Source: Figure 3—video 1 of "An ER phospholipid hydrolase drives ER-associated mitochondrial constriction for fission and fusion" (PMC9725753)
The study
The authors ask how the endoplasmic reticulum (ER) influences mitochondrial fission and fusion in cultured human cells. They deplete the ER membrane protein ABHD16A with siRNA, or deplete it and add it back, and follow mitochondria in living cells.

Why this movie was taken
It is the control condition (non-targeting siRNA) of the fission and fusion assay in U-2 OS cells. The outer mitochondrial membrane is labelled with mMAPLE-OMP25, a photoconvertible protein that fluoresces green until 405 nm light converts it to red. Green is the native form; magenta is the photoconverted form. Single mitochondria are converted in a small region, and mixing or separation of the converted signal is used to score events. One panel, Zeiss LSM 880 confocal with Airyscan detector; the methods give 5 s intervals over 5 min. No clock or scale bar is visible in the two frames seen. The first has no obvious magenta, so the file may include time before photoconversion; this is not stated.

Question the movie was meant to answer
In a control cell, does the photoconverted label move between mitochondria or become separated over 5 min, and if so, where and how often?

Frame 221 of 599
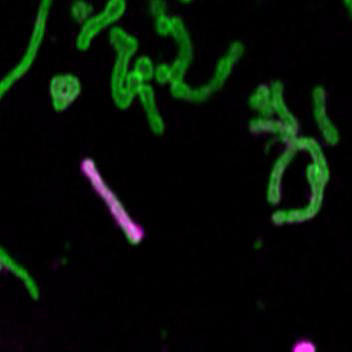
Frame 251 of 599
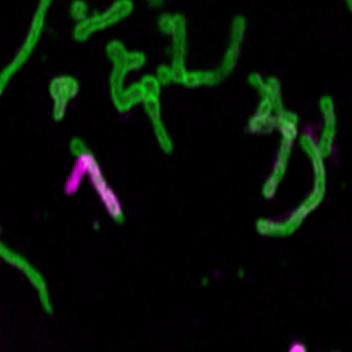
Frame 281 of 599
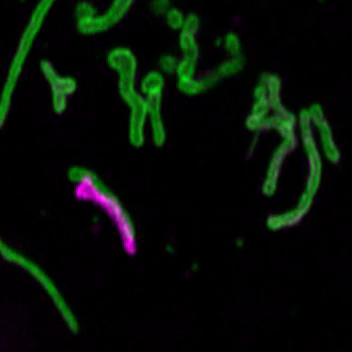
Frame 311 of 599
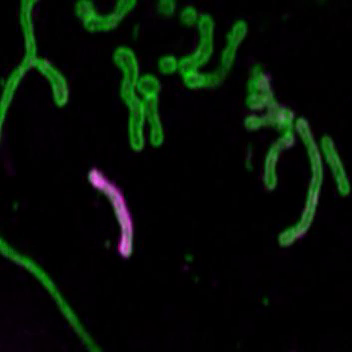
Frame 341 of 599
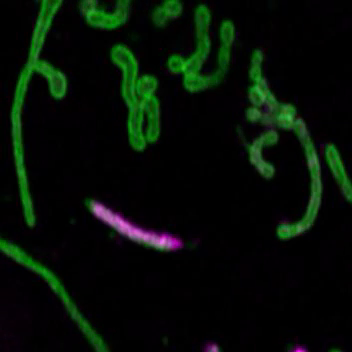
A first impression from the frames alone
Two ring-shaped mitochondria put out an arm that fuses with a neighbour's side. Frames: the small ring opens, becomes three-armed and joins the side of the slender mitochondrion. Much later a second ring shrinks while an arm reaches the side of the rod. Label transfer supports fusion in both cases, so two of the three label-supported fusions start this way. Established: motors can pull thin tubules from mitochondria, and ring-shaped mitochondria are known. Inference: a curled tubule may store slack that can be released as a probing arm, or curling and fusion may merely share a cause such as motor pulling.

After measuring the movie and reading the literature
Two ring-shaped mitochondria each joined a neighbour's side
In one control cell, two mitochondria that had curled into rings each became joined by an arm to the side of a neighbour and mixed outer-membrane label with it, but whether being curled helps mitochondria fuse is untested.

What is missing comes first. The movie carries no microtubule, motor or ER label, gives no fusion rate for curled against straight mitochondria, and samples every 5 s. Whether curling helps fusion cannot be tested here.

What is seen: in one control cell, two mitochondria that had curled into rings each became joined to a neighbour's side and exchanged outer-membrane label, 2 of 2 events. In the first, a short rod curls up after photoconversion with its area unchanged. It opens to a hook at frame 278, is three-armed at 288, and in the next image is linked by a thin neck to a slender mitochondrion. Over nine images before and after, its red/green ratio falls from 0.29 to 0.22 and the slender one rises from 0.13 to 0.17; an unrelated mitochondrion barely moves, 0.115 to 0.122. Mixing looks incomplete, and the ring had opened about 10 s before joining.

In the second, a J-shaped end closes into a ring at 508 and at 571 is joined to the middle of the photoconverted rod. Ring label about doubles, rod label nearly halves, and a red bystander does not fall. Between two successive images the ring loses about 37 pixels of length while arm and stalk gain 38-46, the total staying at about 132-140. That fits slack being paid out, but any arm drawn quickly from a fixed membrane would do so, and closure of this ring had changed traced length by a quarter. Arm and contact share one 5 s gap, so the order is unknown: a free arm before joining is seen in 1 of 2 events.

Does curling matter? Of three clear rings in this movie, two joined a neighbour and one opened without a seen joining. That is too few to speak either way, and I withdraw a larger count of non-fusing rings after closer views. In the rescue movie a straight tubule docks on a rod and is called fusion in Fig 3C, so a ring is not needed; my own ratios there are noisy. Neither other movie repeats the ring event, 0 of 2.

The source paper shows the second event as its Fig 3A fusion example without remarking on the ring, and counts 63 of 85 control fusions as tip-to-middle. The nearest opened paper, PMC7478960, describes motor-drawn tubules that then fuse. What is left as new is a geometry seen once: a ring that tightens as an arm appears. The most likely reading is ordinary tip-to-side fusion from a mitochondrion that happened to be curled.

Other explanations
A) Stored slack: a curl pays out length as an arm and so favours fusion (~15%). FOR: ring loss (~37 px) is matched by arm plus stalk gain (~38-46 px) in event 2; 2 of 3 clear rings joined. AGAINST: any arm drawn from a body of fixed membrane gives this match; in event 1 the ring had already opened and the arm branched from the bend; closure of ring 2 broke length constancy; a straight tubule did the same in video 3.
B) Contact first, arm drawn out afterwards (event 2 only, ~15%). FOR: order hidden in one 5 s gap; rod was shape-shifting at 538-558. AGAINST: rod position changes little from 568 to 578; event 1 shows a free arm at 288.
C) Shared cause such as light or motor stress. FOR: ring 1 forms just after 405 nm light. AGAINST: the right-cluster ring opens at that moment. Not excluded.
D) Overlap without fusion or display artefact: below 3% for event 2; ~5% for event 1, whose label change is small.

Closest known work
Nearest: PMC7478960 (Qin 2020, passages opened). Same: thin tubules are rapidly extended from mitochondria by KIF5B, mostly at ER contacts, and then fuse with others. Differs: no ring as the source in the passages read. Left as new: only the geometry, a ring that tightens by about the length of arm and stalk gained, seen once.
PMC9725753 (source paper, passages and figures read): tip-to-middle is the main type, and event 2 is its Fig 3A example. Differs: shape not remarked on.
PMC3486901 (passages opened): tip-to-side fusion as a dominant reaction, loops in the model. Differs: no ring that puts out an arm.
PMC5762872 (passages opened): ring mitochondria under stress, some reported from self-fusion. Differs: no ring joining a neighbour.
Other hits in checks were not opened.

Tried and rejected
Corrected on rechecking: I first counted three or more non-fusing rings. Closer views show that the right-network 'curl' at ~198-228 is a small fold or overlap, not a ring, and the centre loop from 58 is tangled with a green neighbour so its fate cannot be told; only one clear non-joining ring remains. Docking in video 3 is ~20 s, not ~30 s.
Automatic hole counting: 14 tracks in the main movie, 18 in video 2, 4 in video 3. It finds ring 2 (10 images) and only 3 images of ring 1, but also gaps between crossing tubules, so it cannot give a rate.
Whole-object colour in event 1 was rejected because pooling two objects changes it without mixing; separate regions were used. Ring length at 598 (94.5 px) and total (178 px) discarded because the trace includes the rod. Fast objects show red-green offsets from sequential capture (e.g. rod at 538 and 558).

